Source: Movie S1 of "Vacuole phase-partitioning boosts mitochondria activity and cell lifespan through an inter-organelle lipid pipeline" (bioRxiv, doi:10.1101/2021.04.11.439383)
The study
The authors starve budding yeast (Saccharomyces cerevisiae) of glucose and study how the membrane of the vacuole, the yeast's lysosome-like organelle, is organised, and where its lipids and sterols come from and go.

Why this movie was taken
It is part of a test of lipid exchange between the ER and the vacuole. The cells are lam6Δ: they lack Lam6p, an ER protein at ER-vacuole contact sites that helps regulate this exchange. They were filmed after 40 h of glucose starvation. GFP-Pho8 (white) is a vacuole transmembrane protein known from earlier work to prefer liquid-disordered (Ld), sterol-poor membrane over liquid-ordered (Lo), sterol-rich membrane. There are two columns, labelled by the authors "Discrete Lo domain" (left) and "Discrete Ld domain" (right). Top: maximum intensity projection of the GFP-Pho8-labelled vacuole; bottom: single x-z slice along the yellow line. Each column has its own clock: left 0 to 380.09 s, right 0 to 193.03 s. Scale bar 1 µm.

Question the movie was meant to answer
How is GFP-Pho8 distributed over the vacuole surface in starved cells lacking Lam6p, and does the pattern change over time?

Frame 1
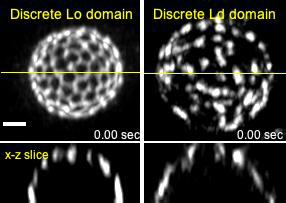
After 40 h without glucose, both vacuole membranes have already separated into Pho8-rich and Pho8-poor areas, but with opposite geometry. The vacuole degrades and recycles cell material. As yeast enter stationary phase, its membrane is known to split into sterol-rich Lo and sterol-poor Ld domains, and in other work Lo domains serve as docking sites for lipid droplet uptake (lipophagy). How much of each phase forms should depend on the sterols, phospholipids and sphingolipids reaching or leaving the membrane. Lam6p, a sterol-transfer protein at ER contacts, is one route for that exchange, so its loss tests whether the balance shifts.

In the left vacuole, GFP-Pho8 forms a connected mesh around many similar-sized, rounded gaps about half a micrometre wide, as expected for discrete Lo domains in continuous Ld membrane. In the right vacuole, Pho8 is confined to separate spots and short bars, while the Pho8-poor membrane appears to be the connected phase. The x-z slices place Pho8 in a broken shell around an empty lumen, so these are membrane domains. The right vacuole probably has a larger Lo fraction, perhaps from altered sterol or lipid content, but Pho8 reports sterol only indirectly. One frame cannot show whether either pattern is stable.

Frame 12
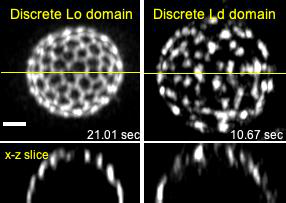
Both vacuoles keep their domain type while the domains move, so these are fluid membrane phases rather than fixed protein scaffolds. In the left vacuole, the Lo domains stay evenly spaced and near-hexagonally packed inside a connected Pho8-rich mesh, but they do change places: by 21 s little of the first arrangement is left. Crowded neighbours probably cage one another, but only for a few seconds. In wild-type vacuoles, Lo domains are reported to merge readily when they collide (PMC10776997); here spacing does not change over 21 s, so something, perhaps repulsion through local membrane bending, may slow merging.

In the right vacuole, the Ld domains rearrange within 1–2 s, too quickly to follow most individually. Short bars and arcs appear and break up, yet Pho8 returns to separate spots and never forms a lasting mesh. Some bars may be brief fusions, but domains moving during the z-stack could also look joined or stretched. Bright spots on the upper-right and lower-left rim hold their positions, so the vacuole is not turning as a whole and the motion is lateral movement within the membrane.

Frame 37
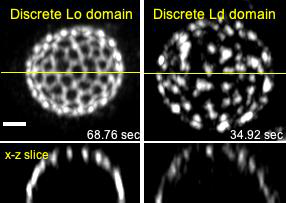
Both vacuoles keep their phase geometry, so the patterns persist while the domains that make them keep moving. In the left vacuole, the Lo domains swap positions and the packing becomes less regular: rows of domains now flank a straighter, brighter Pho8-rich seam near the top. This is probably a packing fault where Ld membrane collects between misaligned rows, and a slight change in vacuole outline may have helped shift them. The gaps stay about the same size and spacing, so there is still no coarsening.

In the right vacuole, Ld spots gather into bars and irregular clusters, but a long bar present near 31 s is gone about 4 s later, with no lasting growth. The Lo surroundings must therefore be liquid, not gel-like. Since Ld is normally the less viscous phase, the slower left-hand domains are better explained by crowding than by membrane viscosity. Rotation of the right vacuole does not account for the contrast, because its brightest rim spots stay where they were at the start while the interior pattern is replaced every second or two.

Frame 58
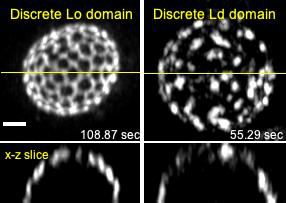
Both vacuoles keep their phase geometry, and the left one does so while its outline changes. From about 88 s it becomes a tilted oval, either deforming or turning as an uneven body. The Ld mesh stays connected and the Lo gaps shift with it, so the domains can slide past one another without merging. The bright Pho8-rich seam has dissolved by about 95 s and a more even, honeycomb-like packing returns, which supports reading it as a transient packing fault. The gaps keep a similar spacing, with no convincing coarsening. The slice's more continuous top at 95–103 s probably means the line crossed more Ld mesh, since gaps reappear by 109 s.

In the right vacuole, the long Ld bar has broken up by 42 s, and other clusters form, including a hook that curves around Pho8-poor membrane at 55 s. Spots look somewhat fewer and larger than at 42 s, but similar swings occurred earlier, so this is not yet evidence of growth.

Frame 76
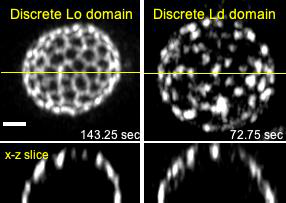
Both vacuoles keep their phase geometry while the domains continue to rearrange within it. In the left vacuole, the Lo domains stay honeycomb-packed until about 132 s. They then line up in steeper rows, and by 143 s a short, bright Pho8-rich seam runs between two rows, with a bright arc at the lower edge. A second seam, in a different place from the earlier one, suggests that packing faults recur wherever rows slip, rather than marking a fixed protein site. One Lo gap beside the seam looks taller than its neighbours. It could be a stretched domain or two that are merging, and a single frame cannot decide. Most gaps keep their usual size.

In the right vacuole, the hook gives way to a rod at 58 s, which is gone by 61 s. A long bar and a branched chain at 64 s also break up within about 3 s. A large clump is present at 73 s, but many small spots remain, so Ld domains probably cluster and separate without net growth, though motion during the z-stack may exaggerate the joined shapes.

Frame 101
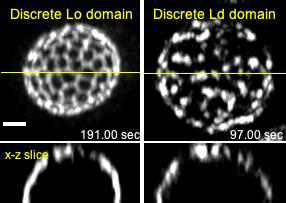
Neither vacuole coarsens or switches its phase geometry. Their domains keep regrouping, but the changes reverse. In the left vacuole, the Pho8-rich seam of 143 s fades within a few seconds, and other short seams form between different rows at about 151, 155 and 157 s before the honeycomb returns. Their short lives and changing places strengthen the packing-fault reading. No outsized Lo gap stands out at 191 s, so the tall gap left no lasting enlarged domain, although its identity cannot be followed. The slice's side walls look more continuous from about 168 s, probably because the line crosses more Ld mesh or small gaps there are blurred in depth.

In the right vacuole, the large lower clump keeps changing shape, through a V and a broad strip, until about 78 s and gives way to mostly separate spots by about 81 s, so some clusters last several seconds. Bars form at 85 s, spots dominate again at 89 s, and a chain and bars appear at 93 s. By 97 s a long Ld strip lines the lower edge. Several chains look beaded, suggesting that some Ld domains line up without fully coalescing. Weak attraction plus a merging barrier could explain this, but motion during the z-stack could also join neighbours artificially.

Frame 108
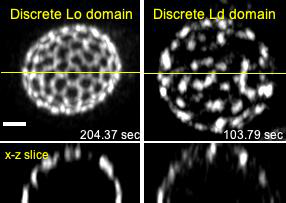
Both vacuoles again keep their domain type, and joined Ld shapes in the right one last only a second or two. The long Ld strip along its lower edge is in pieces by 98 s and mostly separate spots by 99 s. At 101 s an arc curves around Pho8-poor membrane, with thinner strands nearby, but it has broken up by 103 s, and by 104 s a new upright bar stands elsewhere. A truly fused strip under strong line tension (the energy cost of a domain's edge) should shrink into one rounder domain. Dispersal into several spots instead suggests low line tension or spots that were only lined up. Smearing during the z-stack could also create the thin strands.

In the left vacuole, the Lo domains shift within an intact Ld mesh, without a lasting seam or visible growth. Gaps return to the slice's side walls from about 200 s, so their earlier continuity did not mean that Lo domains had been lost there.

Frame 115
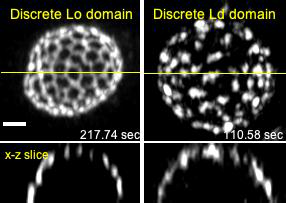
Both vacuoles keep their phase geometry, and the left one does so while its wall bends. By 218 s its left side is flattened, with a shallow notch, and the slice shows that wall lying about a quarter of a micrometre further in than at 204 s. The vacuole is probably being pressed by something unlabelled or has slack membrane, although turning of an uneven body could contribute. The Lo domains stay honeycomb-packed and similar in size, so this bending does not force them to merge. The bright Pho8 line just inside the flattened edge may be a fold seen side-on rather than another packing fault.

In the right vacuole, the upright bar is gone by about 106 s, when a winding Ld strand appears elsewhere and lasts about a second. Branched shapes follow at 109 s, then a faint, incomplete loop around Pho8-poor membrane at 110 s. By 111 s many small, mostly separate spots remain, further evidence against net growth. Low line tension would permit such irregular shapes, but motion during the z-stack could still draw out the thin strands.

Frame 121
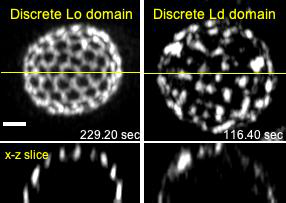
The left vacuole's wall springs back while its phase pattern survives. The slice shows the dented wall still drawn in at about 223 s; it moves back out over the next 6 s and by 229 s lies roughly 0.2 µm further out than at 218 s. The bright Pho8 line inside the edge fades as the dent disappears, which favours a fold seen side-on over a packing fault. The dent was therefore reversible: either a passing push or a fluctuation of slack membrane, though turning of an uneven body is still possible. The Lo domains repack into a honeycomb of similar-sized gaps, so neither the bending nor the recovery forced visible merging.

In the right vacuole, a long, bent Ld strand at 112 s has broken into shorter pieces within a second. Slanted chains at 113 s give way to mostly separate spots at 114 s, and a faint crescent appears at 115 s. By 116 s two large clumps stand among many small spots. Similar clumps dispersed earlier, so these do not yet show coarsening.

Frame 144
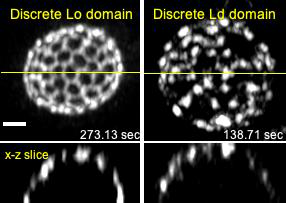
Both vacuoles keep their phase geometry, but the left one now begins to coarsen slowly. Since about 240 s its Lo domains have become fewer per unit of membrane, about 2.5 per square micrometre compared with about 2.9 earlier, and their centres lie about 0.67 µm apart instead of 0.63 µm. The Ld mesh stays connected and the outline hardly grows. Occasional merging or exchange of lipids between domains would do this, but no single merger can be followed, and a slow turn bringing larger domains into view is possible.

In the right vacuole, the two large clumps disperse by 120 s, when a hook curves around Pho8-poor membrane. The hook is gone by 124 s, and a small loop at 135 s has opened into a chain by 139 s. Against this turnover, a patch nearly a micrometre wide toward the upper right stays almost free of Pho8, and a bright spot sits on the rim beside it, both in the places they held at the start. The vacuole is therefore not rotating. The patch may be a large Lo area or a contact with an unlabelled organelle that excludes Ld domains. A clump near the lower edge lasts from about 131 to 139 s, longer than most.

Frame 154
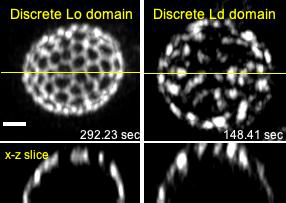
Both vacuoles keep their phase geometry, and the right one shows that its Ld domains do not all turn over at the same rate. The clump at its lower edge, present since about 131 s, is still in place at 148 s. It stretches sideways around 145–146 s and is compact again by 148 s, with no clear net growth. The bright spot on the upper-right rim also holds its position, while interior shapes still come and go: a curved strip at 144 s is gone by 146 s, and new slanted strands and an upright bar are present at 148 s. These slow sites could be larger domains or Ld membrane held at an unlabelled contact, although edge-on membrane also adds brightness at the rim.

The Pho8-free patch beside that spot, which had stayed almost empty except for a brief entry of Pho8 around 109–112 s, is now invaded: spots and chains enter it from about 140 s. Whatever kept Ld domains out has weakened, shrunk or shifted, so it is not a permanent barrier.

In the left vacuole, the Lo domains reshuffle within an intact mesh as the outline tilts slightly. They keep the wider spacing reached by 273 s.

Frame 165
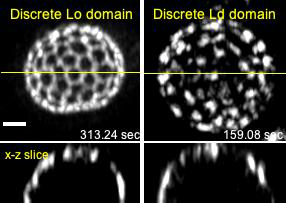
Both vacuoles keep their phase geometry, and the right one now loses a long-lived Ld cluster. The clump at its lower edge is still prominent near 154–155 s, more than 20 s after it formed. It spreads into a flatter strip by 157 s and has become a short strip plus several separate spots by 159 s. This weakens the idea of Ld membrane held at a fixed contact there and favours a slow, reversible cluster; again there is no net growth. The bright spot on the upper-right rim does persist, though it stretches and briefly looks double at 153 s, so it may be a site that neighbouring domains join and leave. Pho8 remains inside the formerly empty patch beside it. Elsewhere, compact spots outnumber long bars by 159 s, while a faint, finely textured patch in the lower interior could be small domains or ones moving during the z-stack.

In the left vacuole, the lower edge flattens between about 309 and 313 s, yet the Ld mesh stays connected and the Lo domains keep the wider spacing they reached before, so this bending neither causes nor reverses the slow coarsening.

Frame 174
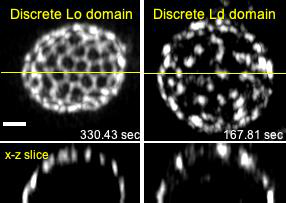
Both vacuoles keep their phase geometry, and the right one briefly shows behaviour that line tension would predict. A horizontal Ld bar in its lower interior at 163 s is followed by a compact, bright clump in nearly the same place at 165 s, as if the bar had retracted. By 167 s an upright oval lies there, and by 168 s only spots of ordinary size remain. If these are the same domain, line tension is high enough to round up some shapes, but whether the clump then split or dispersed cannot be followed. Elsewhere, a slanted rod at 163 s and an arc at 167 s give way to a curved strand at 168 s. The upper-right rim spot dims repeatedly between about 162 and 168 s while Pho8 gathers lower on that rim, but signal keeps returning at the same place, so the site is exchanging Ld membrane rather than moving away.

In the left vacuole, the flattened lower edge rounds out and the outline becomes a tilted oval. The Lo domains repack within a connected mesh, spaced about 0.68 µm apart, clearly wider than at the start, so the slow coarsening has not reversed.

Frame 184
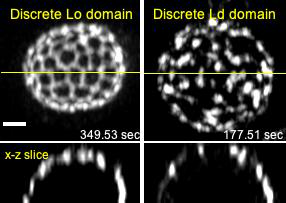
Both vacuoles keep their phase geometry, and the left one's slow coarsening becomes easier to see as its wall flexes again. Around 338–346 s its right side bulges, and bright Pho8 spreads over the shoulder while the lower edge flattens, before the outline rounds out by 350 s. The bright patch is probably wall seen obliquely or folded, though Ld membrane pooling there is possible. The Ld mesh stays connected, and at 350 s one upper Lo gap is clearly wider than its neighbours while some lower gaps look broad or two-lobed. Two domains may have merged in each, or a thin Ld strip between them may be unresolved; the general widening of spacing since about 240 s makes merging the more likely reading.

In the right vacuole, the curved strand gives way to slanted chains by 170–171 s and mostly separate spots at 173 s. Short bars return at 175 s. The upper-right rim spot is bright again by about 171 s in its old position. By 178 s an arc borders a Pho8-poor area beside it, open since about 173 s. Its return near the earlier patch supports a favoured Lo or contact site there, while Ld clusters remain reversible.

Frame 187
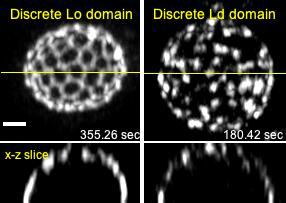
Both vacuoles keep their phase geometry, and in the left one the broad upper Lo gap proves stable. It can probably be followed near the centre from 350 to 355 s, staying slightly larger than many neighbours but rounded, without splitting or absorbing them in that time. Another broad gap lies below it by 355 s. A few seconds is too short to see growth directly, but several broad, rounded gaps in a mesh with wider spacing than before fit slow coarsening in which enlarged domains relax to a round shape, as fluid domains should. Gaps near the rim look narrower because the membrane curves away. A Pho8-rich spot on the right shoulder persists as the wall stays rounded, so it may be pooled Ld membrane rather than only a fold.

In the right vacuole, the arc and the large lower clump disperse within about a second. A slanted bar at left becomes a thick chevron by 179 s, then shorter pieces by 180 s, while clumps gather toward the lower right. Only faint Pho8 signal enters the upper-right Lo area at 178 s and leaves again, so that area is once more unfavourable to Ld domains, though not closed to them.

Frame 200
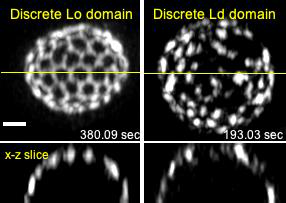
Both vacuoles end the movie with the phase geometry they began with, but the left one has coarsened and the right one has not. In the left vacuole, the honeycomb is still regular, yet its Lo domains are now about a quarter fewer per unit of membrane than at the start, with centres about 0.72 µm apart instead of 0.63 µm and gaps roughly a fifth wider, while the projected vacuole is only about 4% larger. Merging or lipid exchange between domains is therefore slow but not blocked. The Pho8-rich spot on the right shoulder persists throughout and lengthens along the rim as the outline tilts. It outlasts a passing fold, so pooled Ld membrane or a steadily oblique wall is more likely.

In the right vacuole, an Ld strip along the upper edge at 186 s is down to separate spots by 189 s, when a slanted bar lies lower; that too is gone by 191 s. Spots and short chains remain at 193 s, with the same typical size and coverage as at 0 s. The upper-right patch is almost free of Pho8 again.

Losing Lam6p therefore does not prevent phase separation or lock these vacuoles into one geometry. Differing sterol or lipid content probably sets which phase is continuous, but two vacuoles without a wild-type comparison cannot show how Lam6p shifts that balance.

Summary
Both vacuole membranes behave as two coexisting fluid phases that keep their overall geometry while their parts keep moving. Sterol-rich Lo and sterol-poor Ld membrane probably separate because their lipids mix poorly, and GFP-Pho8 marks the Ld phase. The x-z slices show Pho8 in a broken shell, so the pattern lies in the membrane. The left lumen is almost always empty; faint specks, mostly seen in single frames, cross the right one and could be small luminal bodies or processing noise.

In the left vacuole, a connected Ld mesh surrounds rounded Lo domains about half a micrometre wide from 0 to 380 s. The domains slide past one another, and little of an arrangement is left after about 20 s. Short Pho8-rich seams appear (for example at 69 and 143 s) and dissolve. The mesh survives a dent at 218 s that recovers by 229 s, and a flattened edge at 313 s. From about 240 s the domains slowly coarsen: by the end they are about a quarter fewer per area and 0.72 µm apart instead of 0.63 µm.

In the right vacuole, Ld spots, bars and clumps lie in Pho8-poor membrane from 0 to 193 s. The interior pattern is replaced within 1–2 s, although a few clumps last longer (71–78 s; about 131–155 s). Typical spot size and coverage do not change. A patch toward the upper right stays nearly Pho8-free until about 140 s, is invaded until about 176 s, then empties again, and the bright rim spot beside it holds its place throughout, so the vacuole does not rotate.

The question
The movie answers this clearly for these two vacuoles and partly for lam6Δ cells in general. GFP-Pho8 is unevenly distributed in both. It forms a continuous mesh around discrete Lo domains in one, and discrete patches in the other. The pattern changes within seconds by local rearrangement, and on the left its scale also grows over minutes, but its type does not change: compare 0, 143, 229, 313 and 380 s on the left with 0, 73, 116, 159 and 193 s on the right.

The right vacuole was filmed for only half as long, so slow growth there could be missed. Phase identity is inferred from Pho8 alone, and only about the upper half of each vacuole is seen. Without a matched wild-type vacuole, Lam6p's effect cannot be judged.

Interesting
1. Crowded Lo domains coarsen, but slowly. In wild-type vacuoles Lo domains are reported to merge readily on collision (PMC10776997), so bending or another repulsion may slow merging here. I am fairly sure of the coarsening, less sure of its cause: no single merger could be followed, and a slow turn of the vacuole could bring larger domains into view. Film faster in three dimensions, count mergers, and change vacuole tension with mild osmotic shifts.

2. Ld clusters join and disperse, often without rounding up (strip at 97 s, mostly spots by 99 s). This could mean low line tension, perhaps near a mixing transition. Confidence is moderate to low, because motion during a z-stack can join or smear domains. Film one plane faster and measure edge fluctuations at several temperatures.

3. Some sites stay put while the rest of the membrane flows: the Pho8-free patch and rim spot on the right vacuole, and a Pho8-rich spot on the left vacuole's right shoulder from about 340 s. I am sure the right-hand sites are fixed for minutes; the cause is a guess. A large Lo area, a docked lipid droplet or a nucleus-vacuole junction could hold Ld domains out, and such junctions still recruit a resident enzyme without Lam6p after glucose removal (PMC8057812). The left spot may only be obliquely viewed wall. Image Pho8 with an Lo marker, a uniform membrane dye, and nuclear-ER and lipid droplet markers.

